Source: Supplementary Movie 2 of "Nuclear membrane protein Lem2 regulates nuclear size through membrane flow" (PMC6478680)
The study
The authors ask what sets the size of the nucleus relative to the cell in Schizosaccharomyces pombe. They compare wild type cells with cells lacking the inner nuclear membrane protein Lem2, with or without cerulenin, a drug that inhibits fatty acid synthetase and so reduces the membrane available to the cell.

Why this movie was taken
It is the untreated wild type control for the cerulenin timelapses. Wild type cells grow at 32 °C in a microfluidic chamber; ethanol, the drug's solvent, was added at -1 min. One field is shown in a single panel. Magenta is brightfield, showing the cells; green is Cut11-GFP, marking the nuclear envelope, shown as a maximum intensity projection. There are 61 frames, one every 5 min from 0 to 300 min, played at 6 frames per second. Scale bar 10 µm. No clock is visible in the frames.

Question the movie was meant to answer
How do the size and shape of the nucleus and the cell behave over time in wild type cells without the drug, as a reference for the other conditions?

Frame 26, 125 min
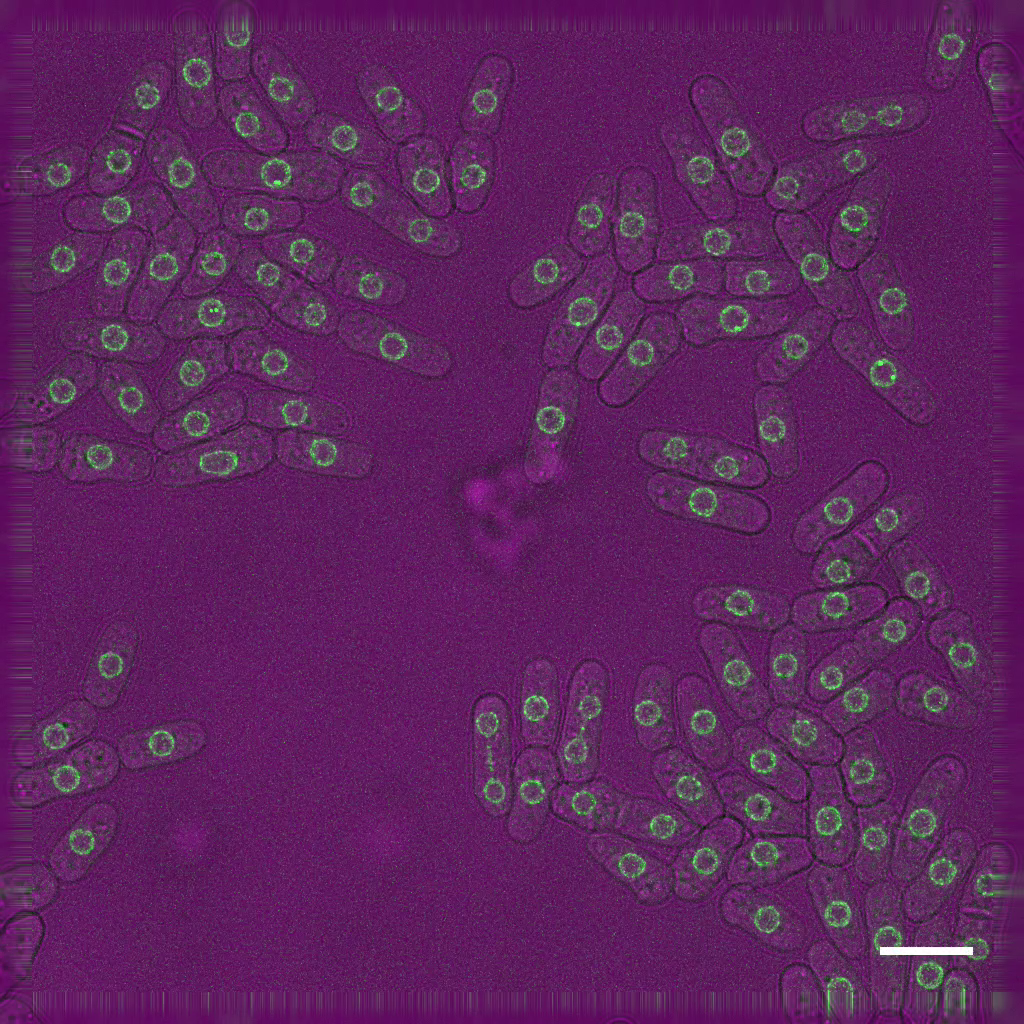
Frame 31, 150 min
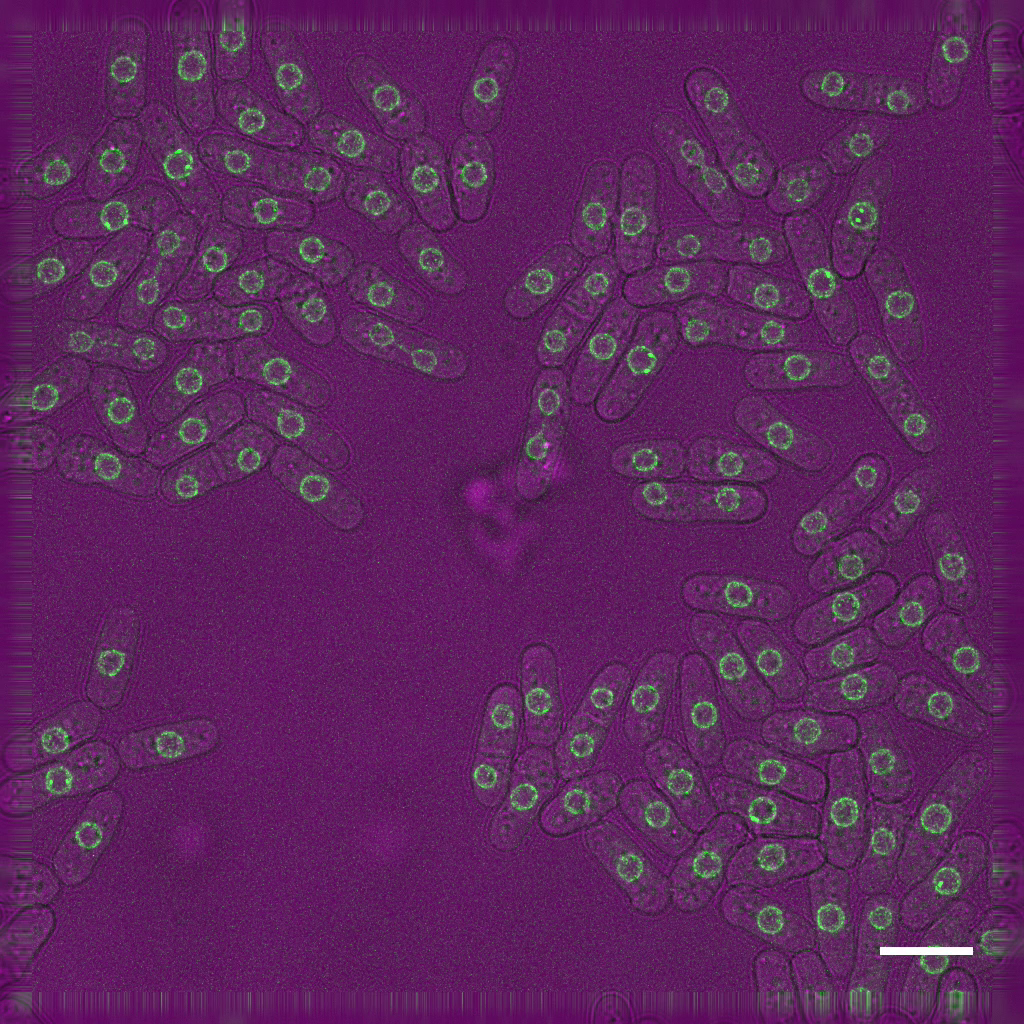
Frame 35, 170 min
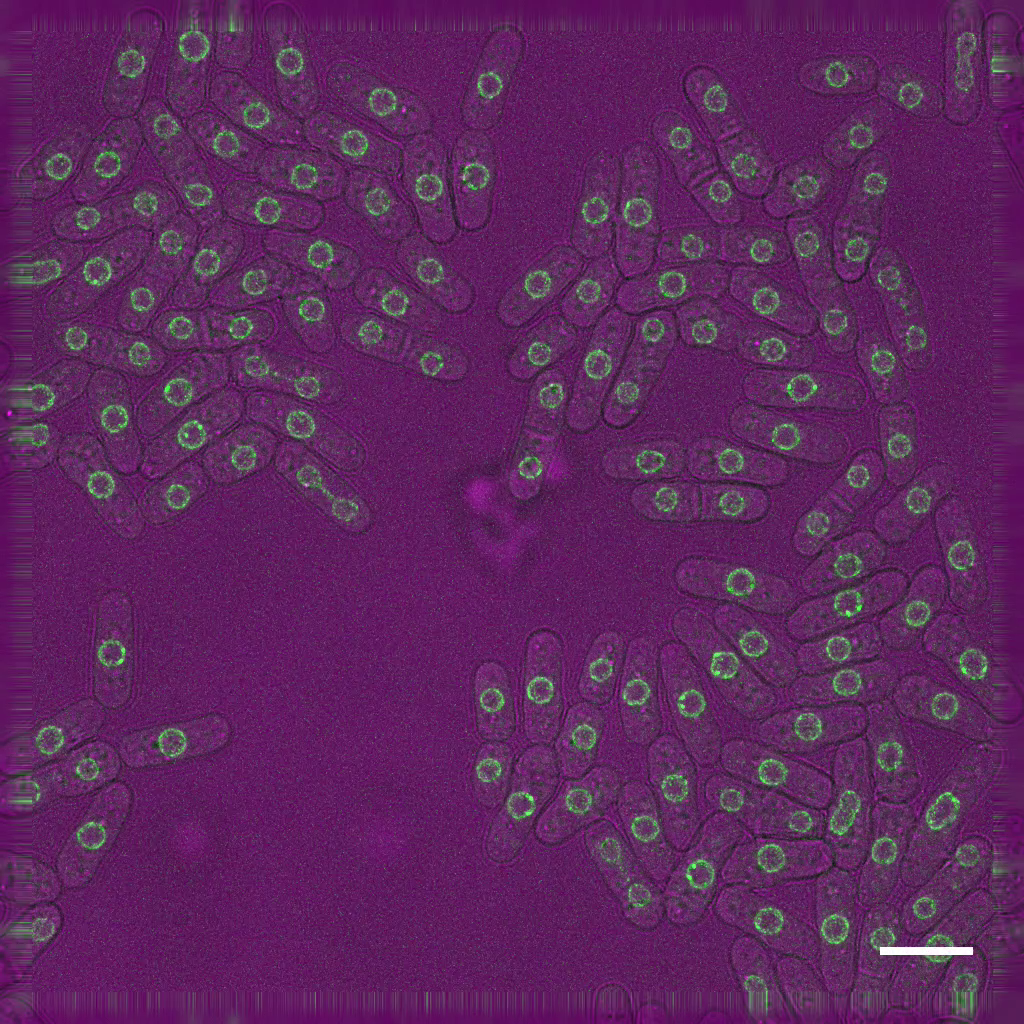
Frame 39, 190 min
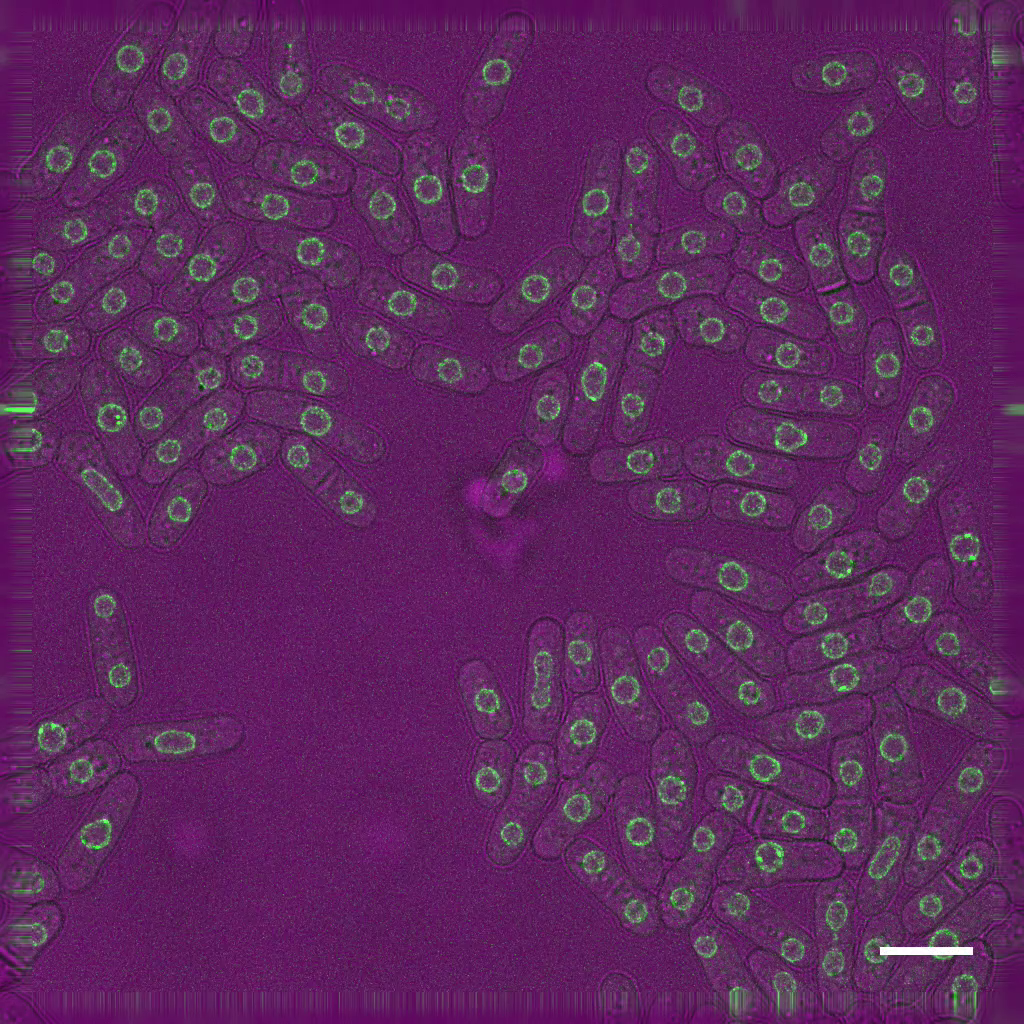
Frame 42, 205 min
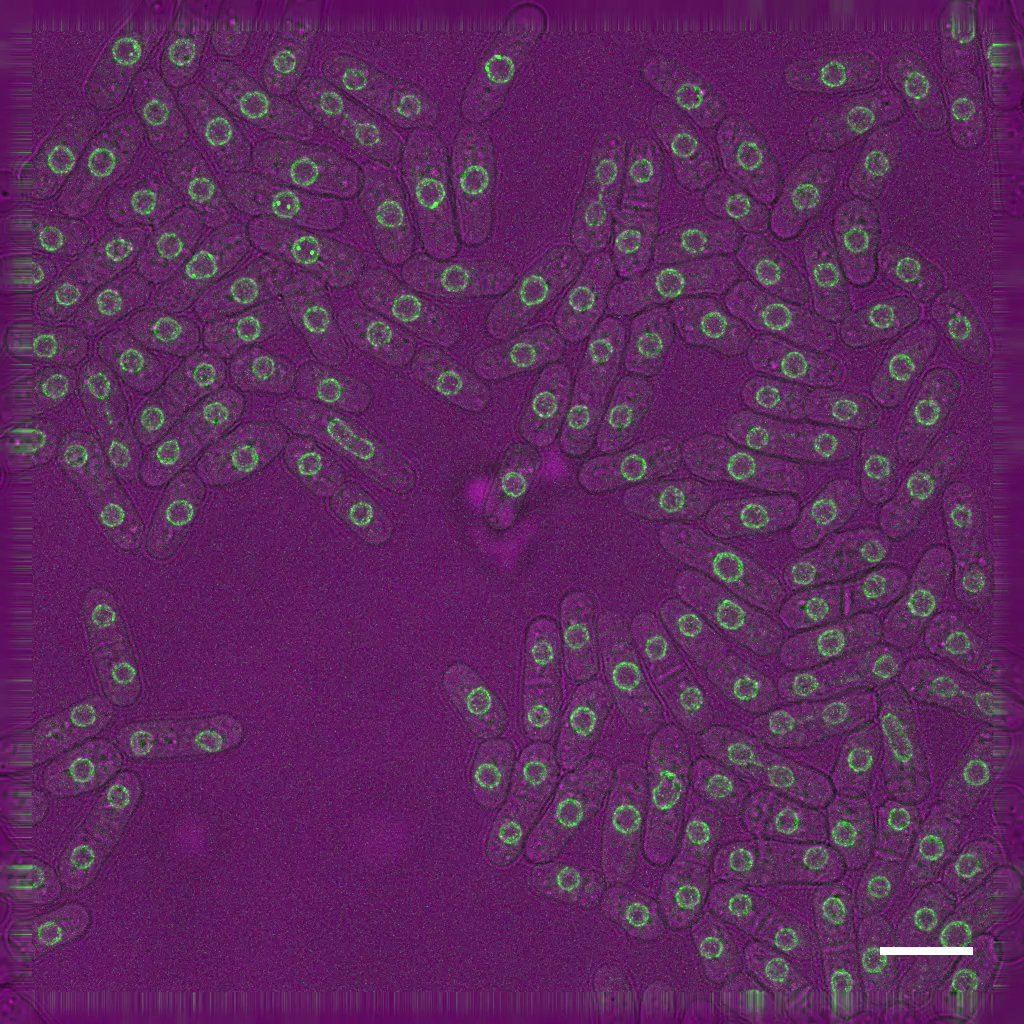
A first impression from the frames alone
A 40 min gap in nuclear division between two neighbouring lineages shrinks to about 10 min in the next generation. Frames: the first cell's nucleus divides at 105 min and its neighbour's at 145 min. The four daughters stay next to each other and can be followed. The early lineage divides again at about 260 and 270 min (intervals of about 155 and 165 min), and the late lineage at about 270 and 280 min (about 125 and 135 min). Established: cells that divide late at larger size tend to have larger daughters with shorter cycles, a signature of size homeostasis. Inference: size correction is visible in one generation here, and nuclear size may be corrected alongside it. The notes describe the first gap and the later divisions without connecting them.

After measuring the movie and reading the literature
Division gap between neighbour yeast shrank by chance
Two neighbouring yeast cells divided 40 minutes apart and their daughters only about 10 minutes apart, but the later daughters were not clearly larger at birth and such gaps did not shrink on average in this field, so the case is best read as ordinary scatter in cycle length.

The first reader's timings are right. The upper of two adjacent cells divides its nucleus at 105 min and the lower at 145; the four daughters follow at 260 and 270, and 270 and 280 min. The gap falls from 40 to about 10 min. This is one pair, and no other movie could test it.

The explanation offered was that the late cell divided larger and had larger daughters, which then cycled faster. The sizes do not bear this out. The mothers began unequal (7.9 against 7.0-7.4 um) and divided at the same length, about 14 um. If size control shows anywhere, it is in the first gap: the smaller cell waited longer. The late daughters were born at 7.0 and 7.5 um, the early ones at 6.4 and 7.9; the means differ by 0.1 um, below the reading error. A birth-size rule then predicts that the 40 min offset persists (inference).

It was lost mainly because the early daughters were slow: 155 and 165 min against about 140 and 132 predicted from birth length. The late pair took 125 and 135 against 137 and 135. The slowest was the larger early sister, kept elongating, and divided at 19.6 um, the longest found among 125 measured divisions after the six largest were checked by eye. That is an overshoot in size, not a correction. Its cause is untested.

Do lineages in this field generally re-converge? Complete cycles last 137 +/- 17 min (n=56). Without the focal families, 90 overlapping pairs of mothers 35-45 min apart have daughters 36 +/- 21 min apart; 11 of 90 lost 30 min or more. With full follow-up the gap is 42 +/- 19 min and 1 of 40 lost that much. Cycle length has no trend with the mother's division time. So the focal pair is uncommon, not impossible, and there is no general shrinkage.

Size control is weakly visible: across 54 other cells, those born longer tend to have shorter cycles (rank correlation -0.33, p=0.015), but the linear correlation is not significant, and sister comparisons show nothing (15 pairs). Nuclear area adds nothing detectable. Lengths were read by eye, not blind, and a third or more of daughters had no timed division.

The parts of the source paper examined use this movie as an N/C ratio control and do not treat lineage timing. Nobs and Maerkl already report shorter doubling times in large newborns, similar scatter and desynchronisation. The observation stands, the interpretation does not, and nothing general is left as new.

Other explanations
1. Size homeostasis shortened the late lineage's cycles (the reader's inference): about 5%. Against: equal mean birth sizes; larger early sister had the longer cycle. For: the rule is weakly visible in the field. Cycle falls with birth length (Spearman -0.33, p=0.015, n=54; but Pearson -0.18, p=0.20; -0.31, p=0.02 without a 205 min cycle) and added length falls with birth length (-0.71+/-0.26, n=53; shared term and automatic division lengths that contain errors). Division length on birth length is flat (0.29+/-0.26). At -5 to -8 min per um the 0.1 um difference explains under 1 min of 30.

2. Nuclear size corrected alongside: about 2%. Newborn nuclear area adds nothing detectable beyond length (-3.0+/-5.3 min per um2). Projected area is noisy; N/C ratio by volume was not measured.

3. Local environment delayed the early or advanced the late lineage: about 9%, untested. All four became enclosed after about 200 min. Against: the delayed cell kept elongating (0.08 v 0.06-0.07 um/min); no field-wide trend of cycle with birth time (rho -0.06).

4. Timing or lineage error: about 2%.

5. Coupling between neighbours: about 2%. Of 10 overlapping pairs of mothers within 150 px and 35-45 min apart, 9 kept daughters' gaps of 20-85 min and 1 fell to 0.

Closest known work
PMC3977849 (Nobs & Maerkl 2014; opened), the nearest: microfluidic lineages of wild type S. pombe, >100,000 divisions. Doubling time 129.3+/-17.4 min at 30 C (here 137+/-17 at 32 C). Large newborns have shorter doubling times; sister times are correlated; stochastic differences desynchronise lineages. Same: the rule the reader invoked and the scatter. Differs: no nuclear marker. Left as new: nothing general; only this one pair, which does not follow the rule.

PMC6488275 (Patterson 2019; opened): size-dependent probability of division, modelled Fantes slope -0.85. Same: scatter in division at equal size is expected. Differs: concerns Cdc13.

PMC6899009 (Cantwell & Nurse 2019; opened): aberrant N/C ratio is corrected generally within one cycle, wild type included. Same marker and interval. Differs: ratio, not division timing.

PMC3956294 (cdr2p sizer; abstract in search only): about 14 um at mitosis, agreeing with 13.9 here.

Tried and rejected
- Automatic tip-to-tip length is unreliable: it failed for the lower mother (12.1 v 13.9-14.5 um by hand) and overstated two of the six largest (19.1, 17.8). Mother-length correlations were dropped; newborn lengths were read by eye from 43 strips, with intervals printed on them, so not blind.
- Losses and the 300 min end censor cycles: 31 of 52 daughters born <=100 min and 53 of 84 born <=145 min had a timed division. Early births alone kept the direction (rho -0.36, p=0.046, n=31) but not the linear fit (r -0.14, p=0.44).
- Sister differences in birth length did not predict cycle differences (15 pairs, focal included: rho -0.25, p=0.38).
- lem2 deletion and Movie 6: cannot test it.

